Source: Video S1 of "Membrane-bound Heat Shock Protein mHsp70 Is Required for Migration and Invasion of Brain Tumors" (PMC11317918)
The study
The authors stain fresh tumor pieces removed from patients during brain surgery for the chaperone Hsp70 on the cell surface, image them live, and ask what membrane-bound Hsp70 has to do with tumor cell behaviour. They also use sorted cell lines, patient-derived cultures and Hsp70 inhibitors.

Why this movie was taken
It is an ex vivo observation of a human glioblastoma (GBM) sample by laser scanning confocal microscopy; no inhibitor is mentioned. Green: FITC-conjugated antibody against Hsp70, applied without permeabilising the tissue. Blue: nuclei (Hoechst 33342 in the live-tissue protocol). Single panel. Coloured dots and lines (red, magenta, blue, green) are tracking overlays on selected cells, not stains; the blue and green overlays should not be confused with the fluorescence. The printed clock runs from 0 to 3920 s, about 25 s per frame over 156 frames. Scale bar 50 µm. Which patient the sample came from is not certain.

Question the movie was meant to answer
How do Hsp70-stained cells in a living tumor sample behave over about an hour, and do they change position?

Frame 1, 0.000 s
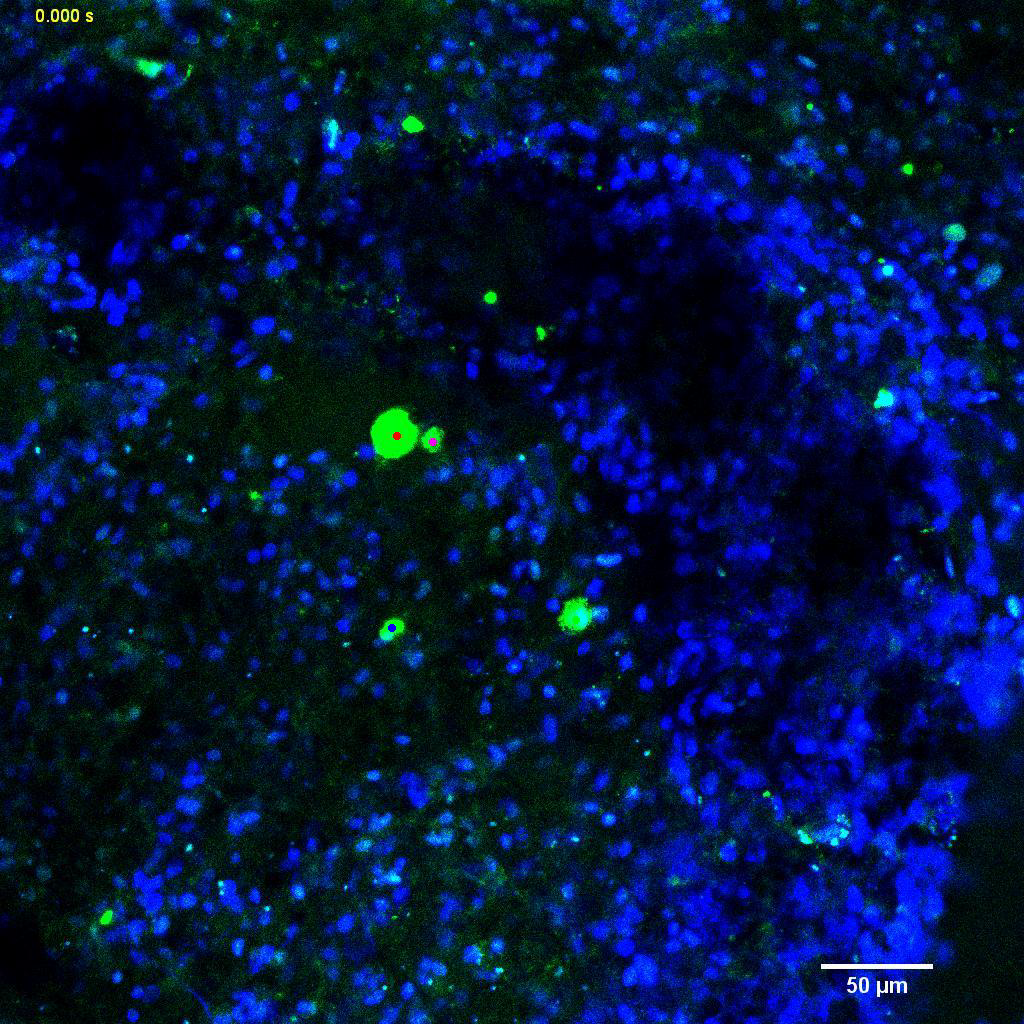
This is a freshly cut piece of human glioblastoma, a packed mixture of tumor cells, microglia and macrophages, vessel cells and other host cells that Hoechst labels alike by their nuclei. Hsp70 normally works inside the cell, refolding damaged proteins and restraining death pathways. In many tumors, a fraction also reaches the plasma membrane, partly through association with lipids. Because the tissue was not permeabilised, the anti-Hsp70 antibody should reach only this surface pool in intact cells; a dying cell with a leaky membrane could also admit it. The movie asks whether strongly stained cells stay put or migrate over about an hour.

At the start, nuclei crowd the tissue, densest toward its outer edge, with nucleus-poor areas between them that could be necrosis, vessel spaces or uneven depth. Only a few cells bind much antibody. The largest is round, about 20 µm across, and lies against a stained partner of roughly 10 µm; two more stained cells sit deeper among the nuclei. The large cell looks filled rather than rimmed, so saturation, internalised antibody or membrane leakage are all possible. The rounded cells show no obvious long protrusions, and one frame cannot tell whether they are motile, or whether they are tumor or immune cells.

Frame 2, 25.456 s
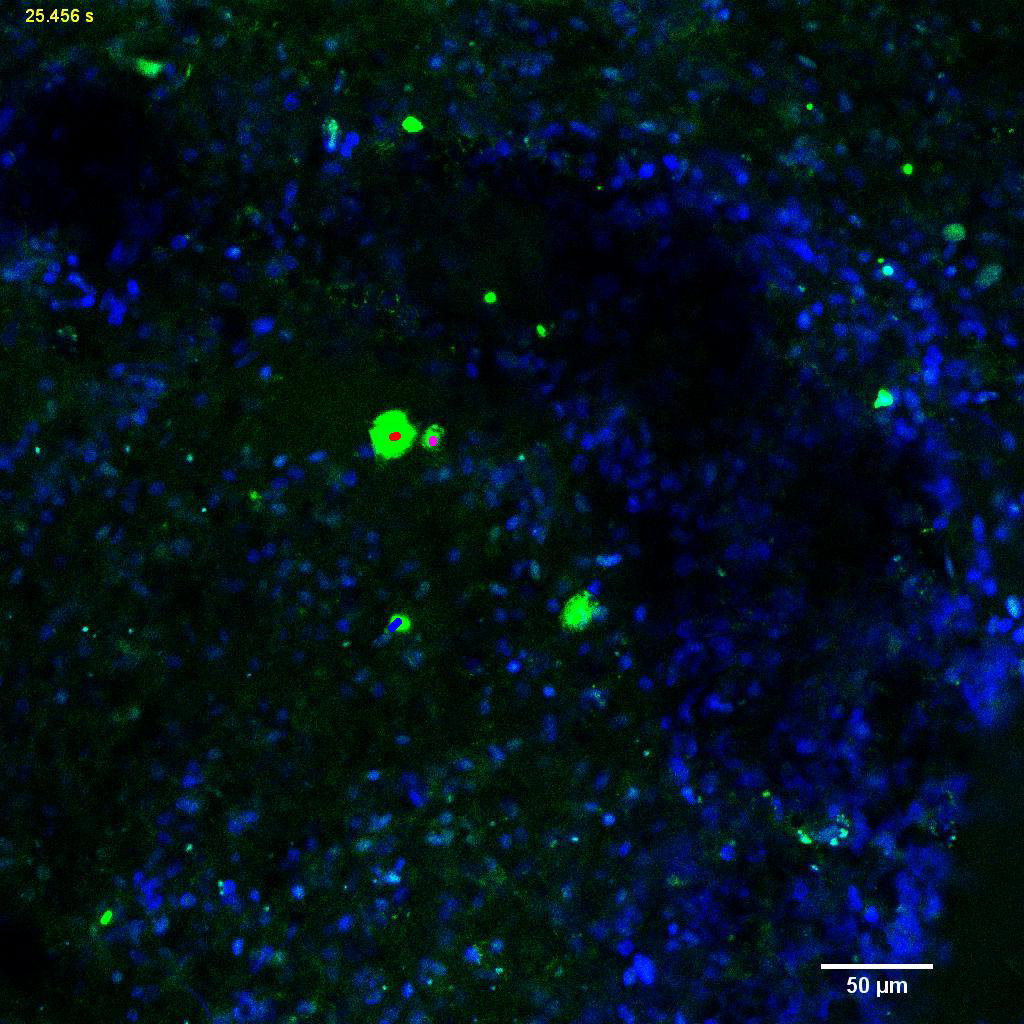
The smaller of the two stained cells deep among the nuclei is already shifting, by roughly 4 µm in 25 s, while stained spots elsewhere hold their places. That argues against simple drift of the whole piece. The larger deep cell changes from rounded to oval and shifts its stained mass by about 2 µm, as a cell remodelling its cortex might. The big round cell and its partner barely move.

If sustained, the small cell's step would be several µm per minute. Glioblastoma cells in patient-derived cultures crawl at about 19–42 µm per hour [PMC12367852], whereas T cells inside mouse tumors average a few µm per minute [PMC6423744], so an immune cell is plausible. One step could also be a brief shape change, passive movement in fluid, or a slight focal change.

Hoechst signal roughly halves by a similar factor in dim and bright nuclei, which stay sharp and in place, while the strong Hsp70 staining persists; a change in acquisition or display explains this better than widespread nuclear loss in 25 s.

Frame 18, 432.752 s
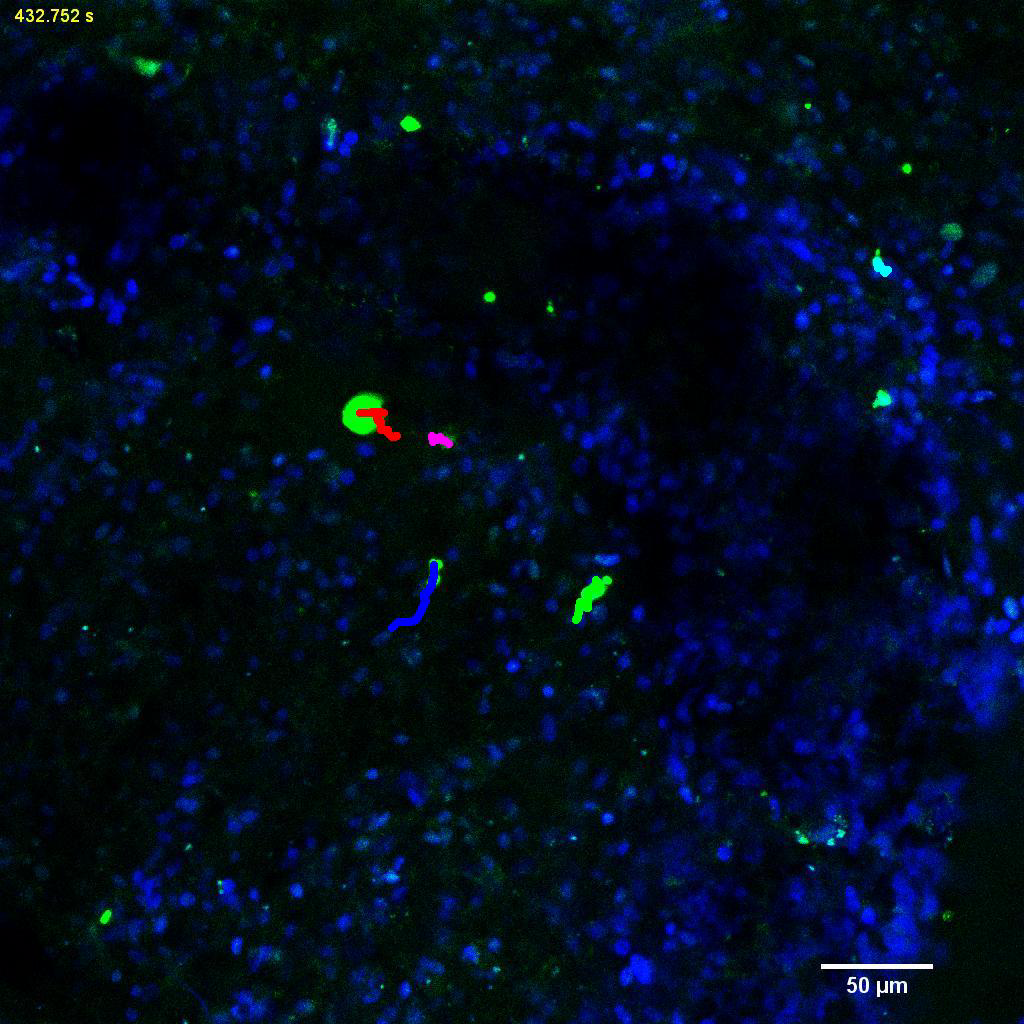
The strongly Hsp70-stained cells are moving through a tissue that otherwise stays put. The small deep cell has travelled about 30 µm in 407 s, roughly 4–5 µm/min on average: a fast start, near standstill around 150–250 s, then renewed advance along a bent path. That sustained travel makes a mere shape or focus change unlikely, and stop-and-go movement fits amoeboid crawling, probably by an immune cell, though the stain does not identify it.

The big round cell also moves, about 16 µm, and turns sharply near the end. It lengthens, develops a notch, then rounds up again, as active actomyosin remodelling would produce; that favours a living cell over a leaking, dying one. Its partner shifts the opposite way, so the pair separates. Surrounding nuclei and several stained spots stay in place, arguing against tissue drift.

The larger deep cell, partly hidden by its own track, moves about 12 µm, mostly within the first five minutes. Its stained area halves as it narrows. By about 305 s a round stained knob stands some 12 µm ahead of the body, joined by smaller stained beads, and body and knob then draw together. This reach-and-contract sequence suggests a cell squeezing between resident nuclei. Whether surface Hsp70 contributes to movement remains untested here.

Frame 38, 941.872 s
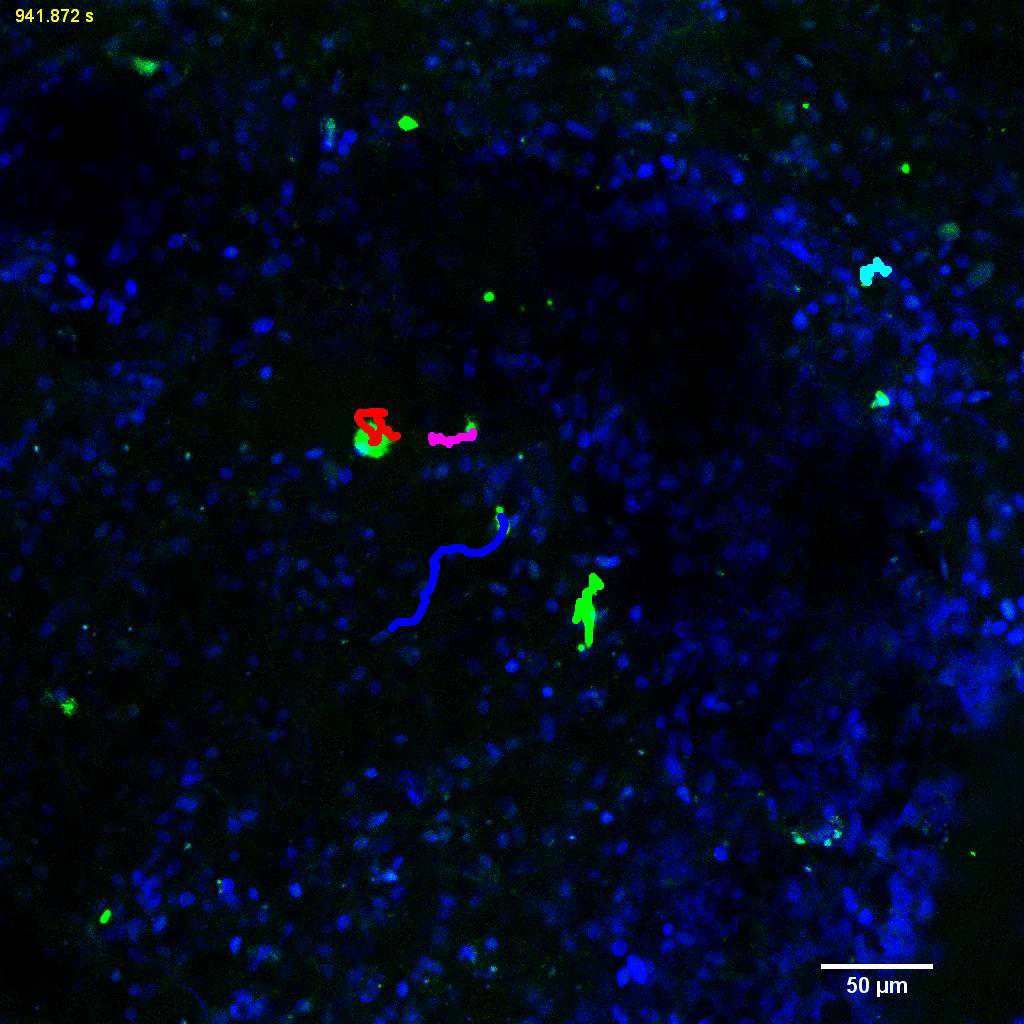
The Hsp70-stained cells keep crawling, but each in its own way. The small deep cell pauses, turns sharply, then covers most of about 40 µm before slowing again near the end. Its average stays near 5 µm/min, with a rounded stained knob often extending ahead of its body, probably a leading protrusion. Such bends suggest it is threading between nuclei that hold position.

The larger deep cell reverses: at roughly 760 s stained knobs extend back the way it came, and by 942 s the body has followed about 15 µm, to near its starting level, with knobs reaching some 12 µm further. It becomes long and narrow, about 15 by 5–6 µm, as it passes between two stationary nuclei, as a cell squeezing through a tight gap would. The big round cell doubles back about 13 µm, then nearly stops, so it looks confined rather than directed. Its dimmer, patchier stain may reflect bleaching or a focus change, and Hoechst signal at its edge may be a resident nucleus beneath it. Its partner continues away.

Another stained cell appears to enter from the tissue beyond the field. Because the paths diverge and reverse, a shared flow is unlikely. Several compact stained spots remain essentially fixed, though some are small and lack clear Hoechst signal, so they may be debris rather than resting cells.

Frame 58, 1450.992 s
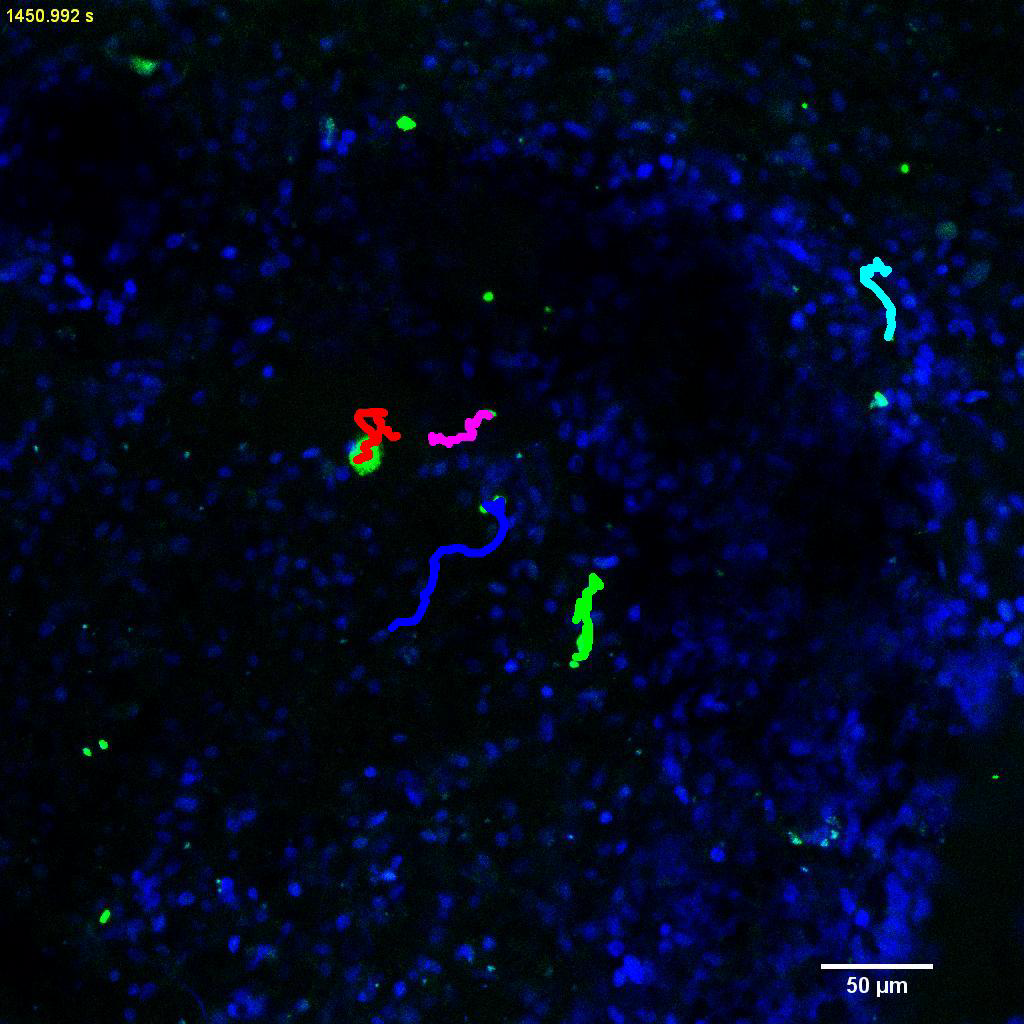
The motile Hsp70-stained cells alternate between travel and local probing. The small deep cell, earlier the fastest, has nearly stopped: it ends only about 8 µm from where it began this interval. A stained knob reaches straight ahead around 1020–1045 s, another then emerges to the side, and from about 1070 s this side knob stays out, 6–9 µm from a two-lobed body, to the end of the interval. The cell has probably committed a protrusion without moving its body into it, perhaps because it faces an obstacle.

A tracked cell near the nucleus-rich outer zone does the opposite. It dwells until after about 1120 s, then travels some 25–30 µm at roughly 5 µm/min, though its track hides most of its stain. The larger deep cell hesitates and later advances about 10 µm, again with stain at its tip. The big round cell resumes slow movement, about 8 µm, and briefly shows a stained knob beside it near 1370 s, while its former partner continues away.

The cell that entered from the tissue edge has moved about 20 µm, and its stain now forms two spots. These could be two ends of one polarised cell or separate bodies; division is not shown. Uneven Hsp70 stain could reflect membrane domains or antibody-induced clustering.

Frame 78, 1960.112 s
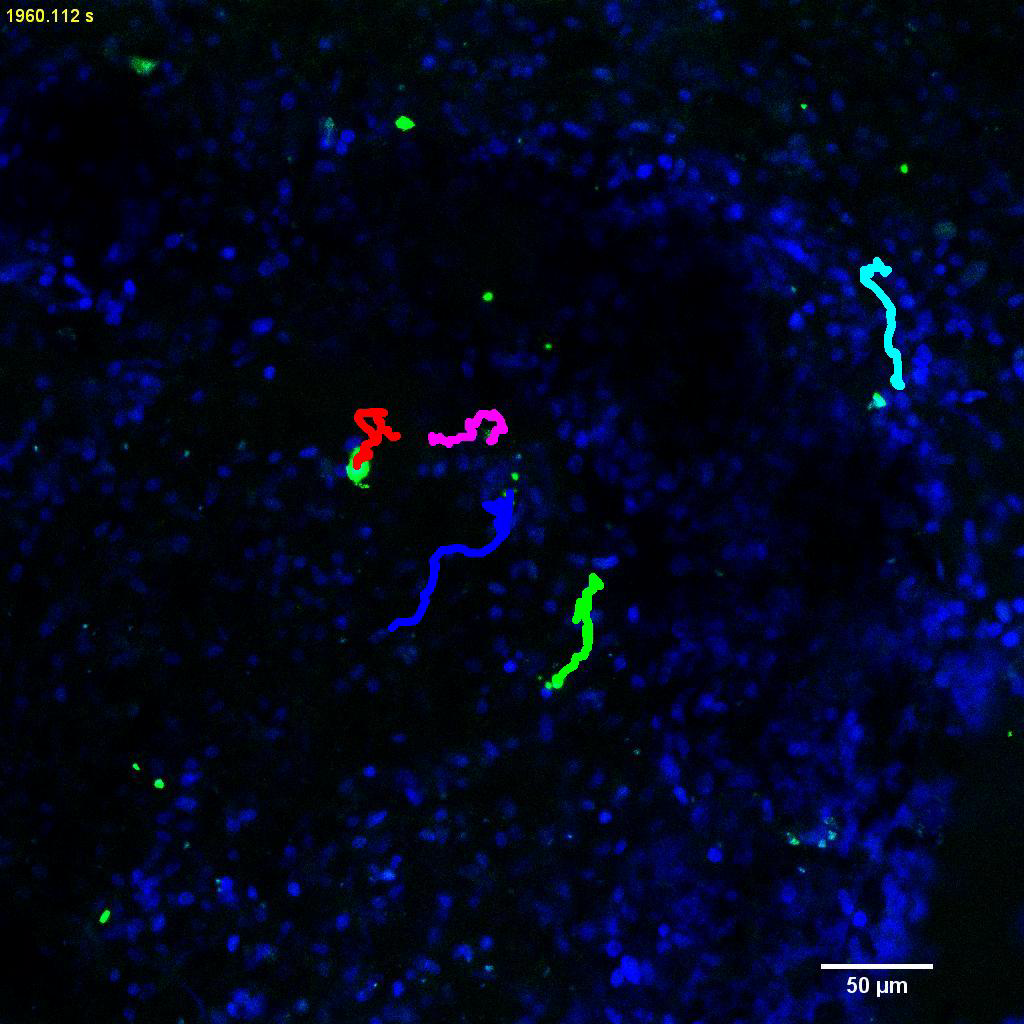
The Hsp70-stained cells keep crawling in bursts, and several change polarity. The small deep cell's stained lobes swing back about 10–15 µm by roughly 1630–1700 s, then forward again, leaving little net progress. Its front and rear are probably switching, perhaps as it searches around an obstacle.

The big cell's former partner stops moving away and curls back. The big cell itself narrows and shifts only about 5–7 µm, mostly near the end, after small stained knobs come and go at its side around 1650–1750 s; this is consistent with slow cortical remodelling. The larger deep cell advances about 20 µm, mostly between about 1530 and 1700 s, then dwells with small stained spots beyond its track. The tracked cell near the outer zone bursts at up to 8–9 µm/min around 1630–1700 s and slows near a fixed stained cluster; contact or attraction is not established. An untracked stained body also shifts some 15–20 µm, so movement is not limited to the selected cells.

The two spots that entered from the tissue edge move about 25 µm together, now 13 µm apart and aligned with travel, the brighter one leading. This favours one elongated, polarised cell over unrelated bodies, though two cells moving together remain possible. Nuclei around these cells stay put.

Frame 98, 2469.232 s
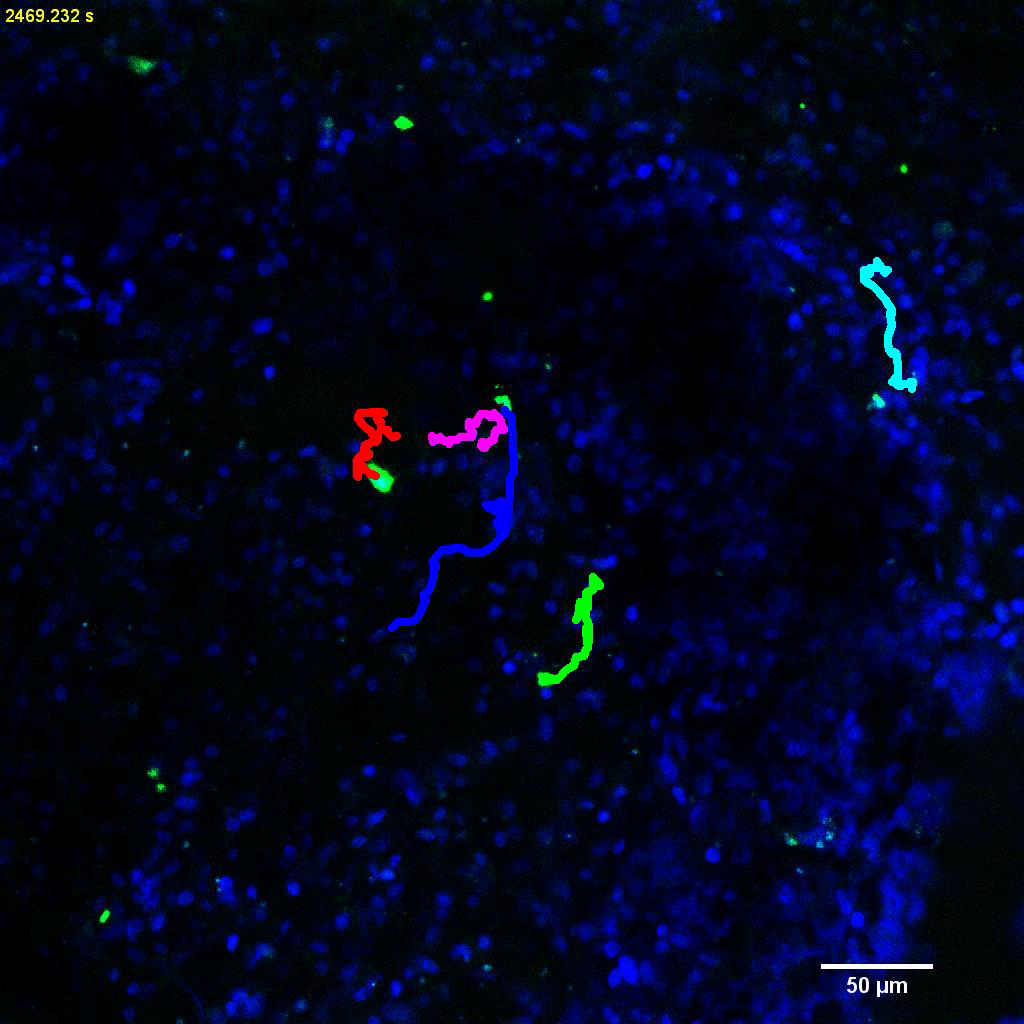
The Hsp70-stained cells keep alternating between travel and arrest. The small deep cell ends its long back-and-forth phase and runs nearly straight for about 38 µm, roughly 4–5 µm/min with short surges of 7–9 µm/min, then slows after about 2400 s. Rounded stained knobs stay ahead of its body, as expected for a protrusion that has finally stabilised as the front. It passes close to the big cell's former partner, which hardly moves; contact is not shown.

The big cell first holds its body nearly still while a stained knob appears beside it. By about 2390 s its body stretches toward that knob, then rounds up there, about 11–12 µm away. This extend-then-follow sequence fits active, contractile crawling. Hoechst signal now overlaps its stain and may be its own nucleus.

The edge pair swaps ends. Around 2040–2090 s the brighter, leading spot backs up some 10 µm while the smaller one keeps going, passes it and becomes the front by about 2215 s, 9 µm ahead; they then stay 6–9 µm apart. Two lobes of one cell reversing their roles would explain this, but two cells moving past each other cannot be excluded. The larger deep cell and the outer-zone cell shift only about 5 µm, the latter lingering by the fixed stained cluster.

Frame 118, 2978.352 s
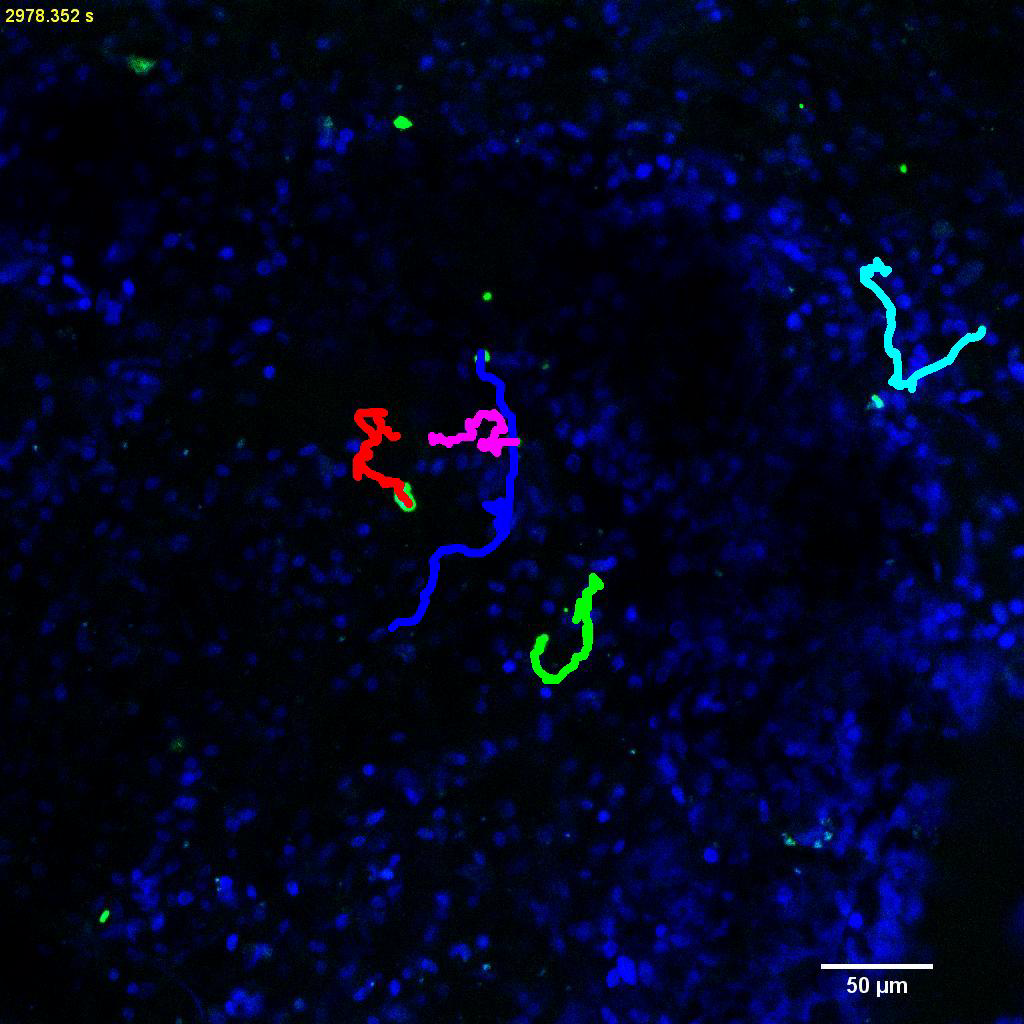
The Hsp70-stained cells trade travel and arrest again. The outer-zone cell, which had lingered by the fixed stained cluster, turns away after about 2550 s and travels some 40 µm at 5–6 µm/min. The cluster stays put, so any contact between them was not a lasting attachment.

The small deep cell slows from about 5 µm/min to a stop around 2720–2900 s. Its stain gathers into a compact ring around the track tip, probably a rounded cell with retracted protrusions, before it moves on about 6 µm. The larger deep cell makes a U-turn; a small stained spot pulls ahead of its body, from about 6 µm at 2670 s to 18 µm at the end, perhaps marking the tip of a leading process.

The big cell creeps forward about 5 µm by roughly 2620 s, waits until about 2720 s, then narrows and elongates along its path as it moves roughly 9 µm, consistent with squeezing forward. Its former partner moves away again.

The edge pair becomes one by about 2650 s as the smaller spot dims and disappears into the larger, which fits lobes of a single cell. The remaining spot shifts about 12 µm, turning away from its earlier course, and dims, probably leaving focus.

